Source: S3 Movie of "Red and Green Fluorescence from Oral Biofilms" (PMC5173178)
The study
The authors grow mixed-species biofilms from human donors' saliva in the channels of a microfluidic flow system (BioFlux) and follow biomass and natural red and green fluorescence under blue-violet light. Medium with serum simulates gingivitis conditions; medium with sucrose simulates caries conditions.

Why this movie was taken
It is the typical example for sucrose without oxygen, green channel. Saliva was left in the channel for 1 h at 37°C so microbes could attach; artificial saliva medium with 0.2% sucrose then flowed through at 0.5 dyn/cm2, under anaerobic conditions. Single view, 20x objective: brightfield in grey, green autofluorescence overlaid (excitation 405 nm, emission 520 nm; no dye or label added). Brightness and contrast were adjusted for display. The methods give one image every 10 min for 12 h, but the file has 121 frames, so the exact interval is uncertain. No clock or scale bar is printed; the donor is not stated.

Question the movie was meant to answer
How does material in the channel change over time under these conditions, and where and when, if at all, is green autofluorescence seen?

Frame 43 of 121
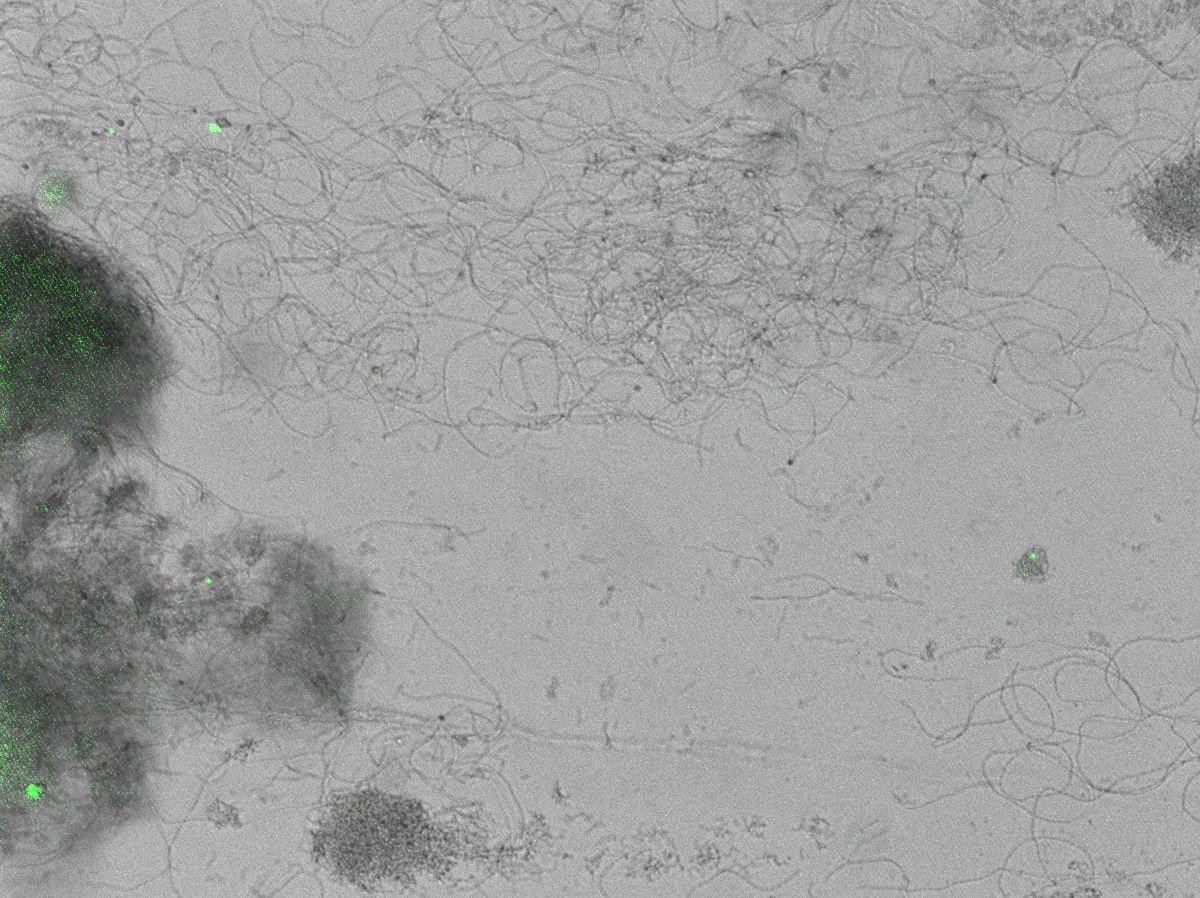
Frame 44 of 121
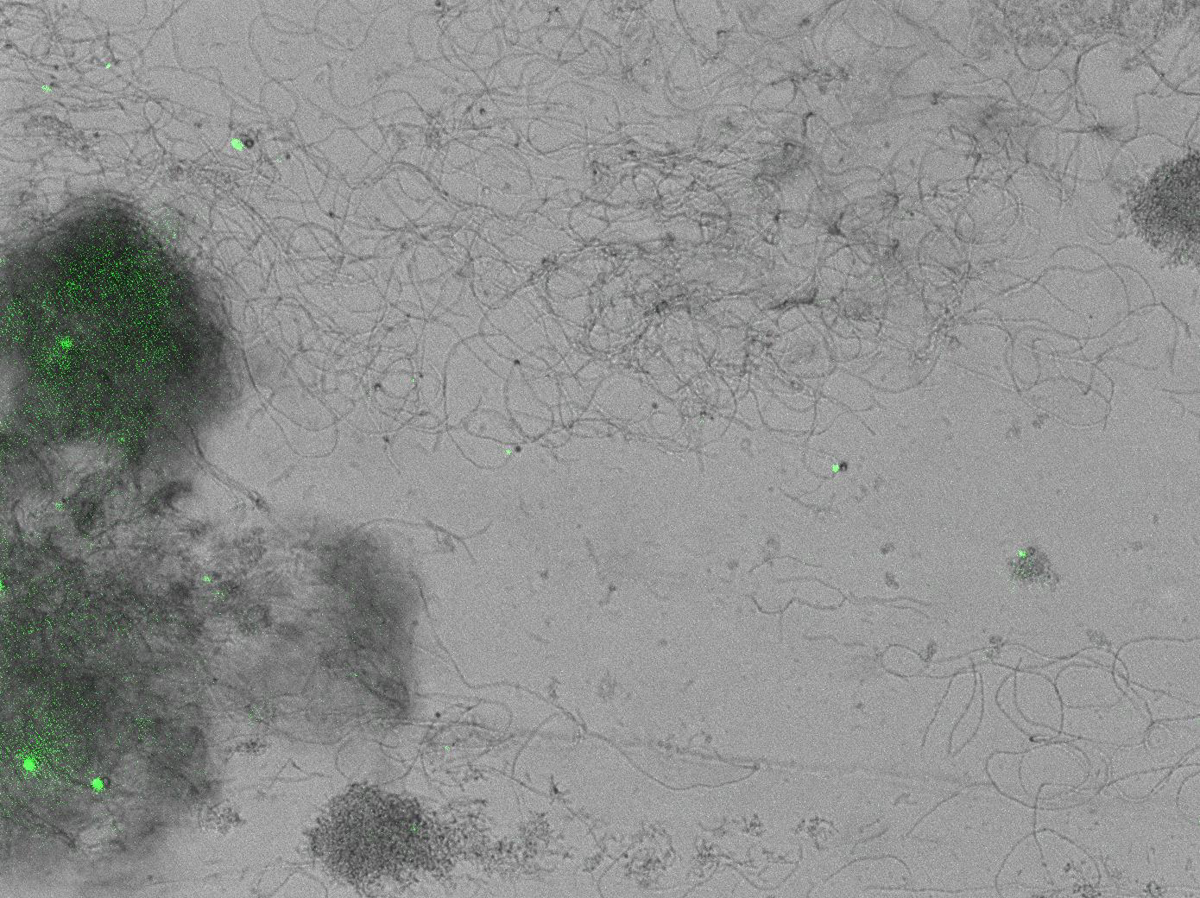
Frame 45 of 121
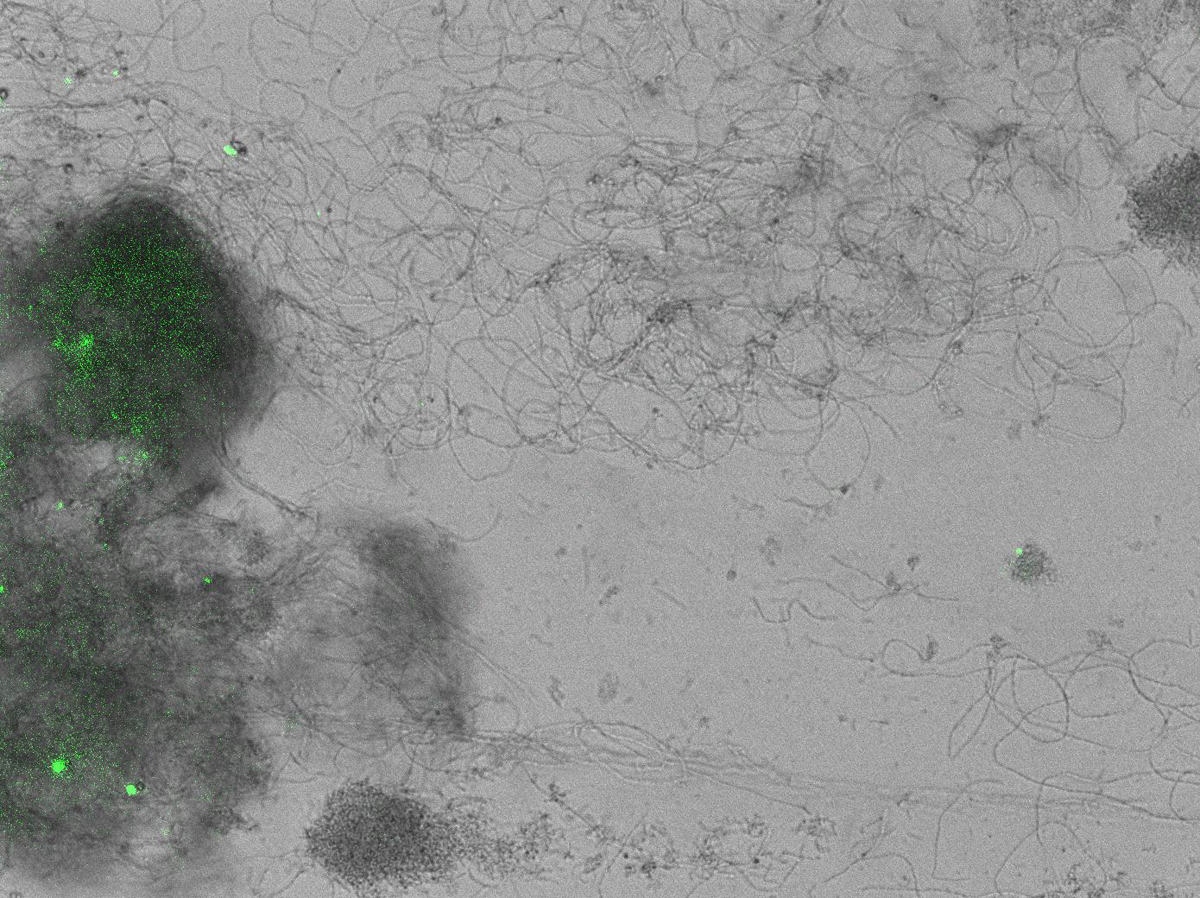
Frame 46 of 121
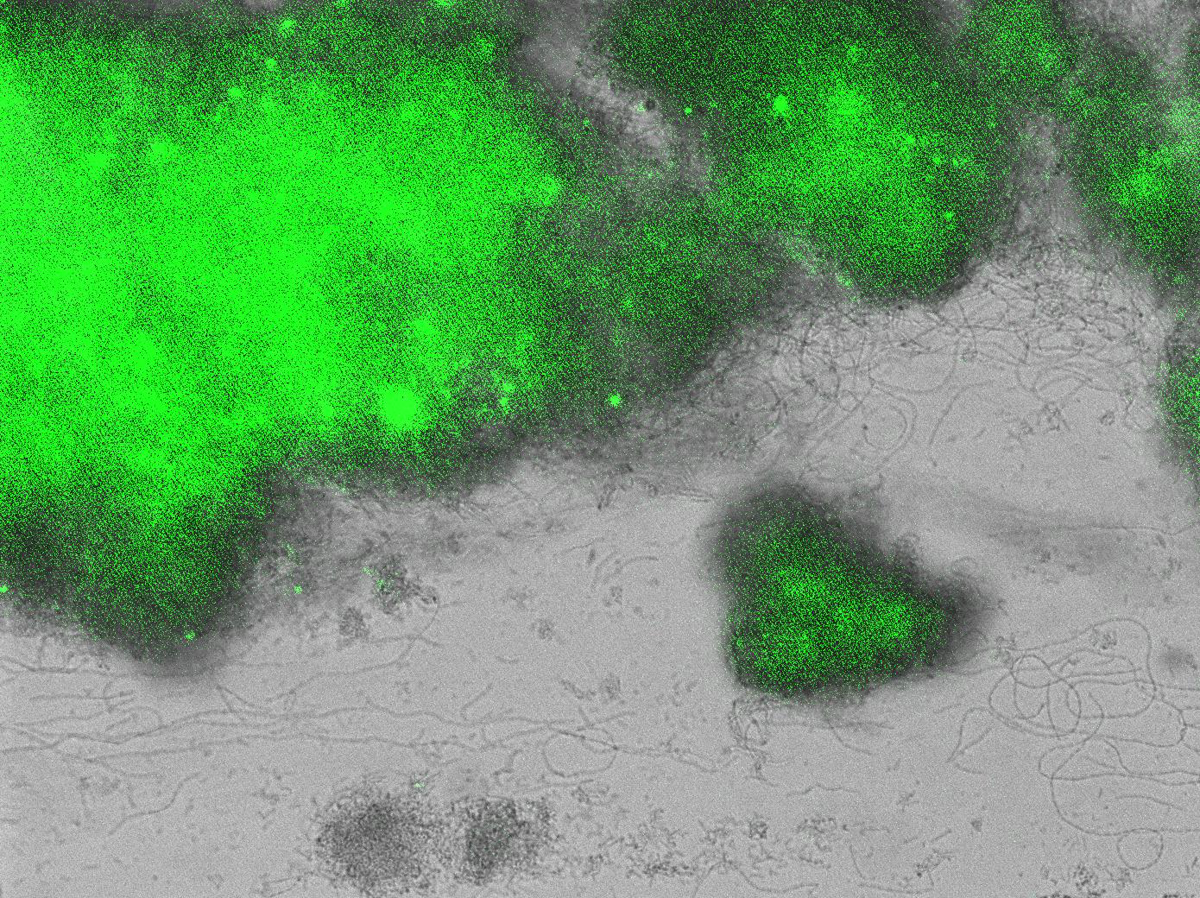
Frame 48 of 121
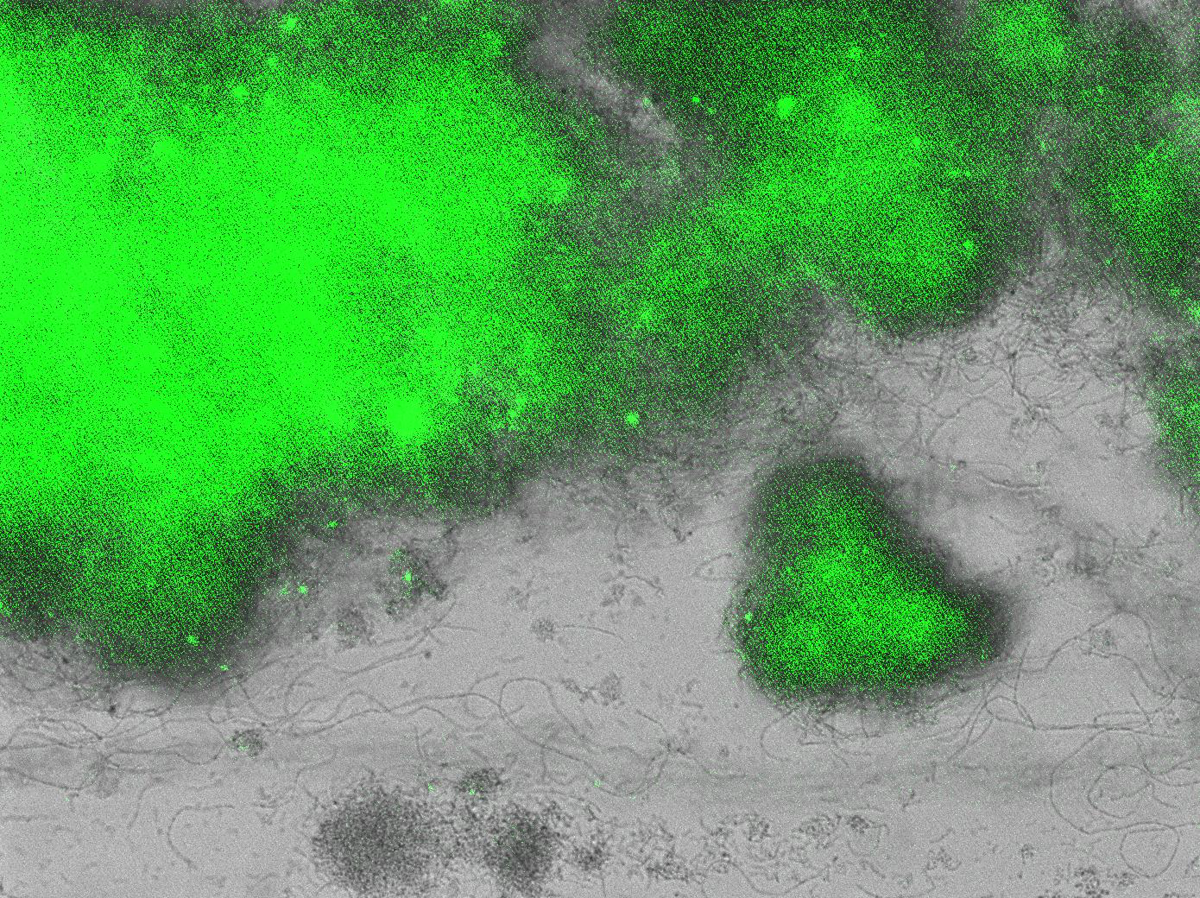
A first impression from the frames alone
Imported thick biofilm glows while a dense resident colony in the same view stays almost dark. Seen: broad green fills the imported lobes and saturates in the core, while the dense, optically dark compact colony shows almost none in the same frames. The lobes' dark rims and the barely green leading lobe at 43-45 also show that opacity and green do not match. Established: flavins emit green when oxidised and much less when reduced, and signal adds up with depth in widefield imaging. Inference: stacking explains part of the core signal, but a different species mix, age, redox state or trapped host material probably adds to it. If so, emission would mark biofilm composition or history rather than amount.

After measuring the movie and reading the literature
Thick biofilm clumps glow; a thinner colony barely
Thick clumps of mouth biofilm that suddenly appear in the channel glow green far more than one small colony already there, mostly because the clumps block much more light and are probably thicker, although at equal darkness this one colony still looks about five times dimmer for reasons the movie cannot settle.

The decisive test, raw green against measured thickness, cannot be run on these adjusted composites. What follows is relative.

Thick biofilm appears from one frame to the next at 43 and 46 and has largely gone at 51; transport into view is inferred. The lobes are vividly green and a round colony at the lower margin is not. This contrast is seen. Its description as equally dense material is wrong: the colony's absorbance is at most 0.27, the lobes' 0.6-0.8. At frame 50 green follows absorbance with rank correlation 0.95-0.97, and dark rims fall on that curve. Part of the core is saturated, and weak green is cut to zero by display adjustment. Amount of material plus display therefore explains most of the visual drama (about 80%; thickness itself is inferred).

A residual remains for one colony. At equal absorbance it is below the mean of the other material in 8 of 8 frames, and below its 10th percentile in 5 of 5 frames 46-50, about five-fold dimmer at 48-50. Against this, in 3 of 3 frames 43-45 it lies within the imported range. Matching sharpness keeps the gap in 8 of 8 frames, but that measure is mostly image noise. After the lobes leave, its neighbour is greener in 71 of 71 frames, median three-fold; this is one pair, the neighbour is blurred and perhaps taller, and the dim colony's green fluctuates near the clip level in step with a third colony.

Two other green movies show unequal green at equal absorbance above the clip level, in one chosen pair each: S5 60 of 60 frames, S1 82 of 82, medians 3.1 and 3.35. S1 has a left-right trend, so illumination is not excluded. No other movie repeats the resident-versus-imported pairing. In S4 red, thick lobes at the top are about three times brighter than those lower down, which again leaves illumination open.

The source paper reports green in line with biomass, yet patchy and location-specific, and asks whether spots reflect the microbiome. Fig 5 shows a dark lobe weak in green; Figs 2, 3, 4 and S1 Fig do not make this comparison. Species and stress are known to alter green emission.

Verdict: ordinary. Amount dominates; composition, age or host material may add (about 40%), untested. What is left as new is a small matched-absorbance comparison, a case of the patchiness the paper already describes.

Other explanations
1) Absorbance is a poor thickness proxy (~45% as explanation of most of the residual): the dim colony is sharp and granular, the greener neighbour blurred, so equal A may mean unequal depth. Against: sharpness-matched gap in 8 of 8 frames, a weak control; unmeasured thickness remains.
2) Light spread from the saturated core (~20%): imported material closer to lobes is brighter in f48 and f50 (14.5 or 13.9 at 5-15 px vs 9.6 or 8.2 at 60-100 px). Against: clear-area halo only 0.4-1.5 beyond 30 px there (a clipped value, so a weak bound), gap persists >60 px, pair differs after the lobes leave.
3) Uneven excitation (~15%): red background brighter at the top; thick material in S4 red is 21.8 in the top vs 6.6 in the lower half at f46, compatible with weaker signal low in the field or with thinner lobes there; S1 green per absorbance falls left to right (1.5 to 0.46). Against a several-fold green effect: 0.7-0.93 of field median at the colony's position in S1/S5; neighbour only ~150 px away is greener.
4) Species mix or growth history (~30%): compatible, untested.
5) Redox (~10%): reduced flavin in thick anaerobic cores would lower, not raise, green (established knowledge); oxygen unmeasured.
6) Trapped epithelial cells (~15%): the paper saw green epithelial cells at the start; no such cell was identified in these lobes.

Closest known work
Nearest: PMC5173178 (opened; the source). Same data and same ideas: green follows biomass, is patchy, and may reflect microbiome. Left as new: only a per-absorbance comparison between objects in a field, from adjusted composites, with one colony and three movies.
PMC8303189 (opened, passages): under 405 nm, S. mutans and A. actinomycetemcomitans emit near 500 nm, P. gingivalis near 635 nm, attributed to flavins versus porphyrins. Species dependence in pure culture, not biofilm fields.
PMC6092379 (opened, passages): E. coli green autofluorescence rises under antibiotic stress, linked to flavins, with cell-to-cell variation; planktonic, 488 nm.
PMC9231254, PMC7467919 (openings only, not opened): flavin green as a metabolic readout; red/green ratio in oral microcosms.

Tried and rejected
Display change alone: both materials share each frame, so it cannot create their order; it can distort ratios near the clip level, and the triangle's doubling over 46-50 is unexplained. Recovering clipped green with a clipped normal gave unstable widths (2-26) and was discarded. Flat-field from red background discarded: it may be stray light and does not match S1/S5 green. Red as an independent channel (S4): brightfield matches (0.993-0.998 at the frames 42-51 tested) but red is about 0 in both colonies and 1-1.6 in imported material at equal absorbance, too weak for a ratio; its sign agrees with green in 5 of 5 frames. Sharpness matching did not remove the gap but is weak. Positive control: the same measure finds S5's oval, obvious by eye. S2 and S6 viewed: red also unequal among dark masses, by eye only.

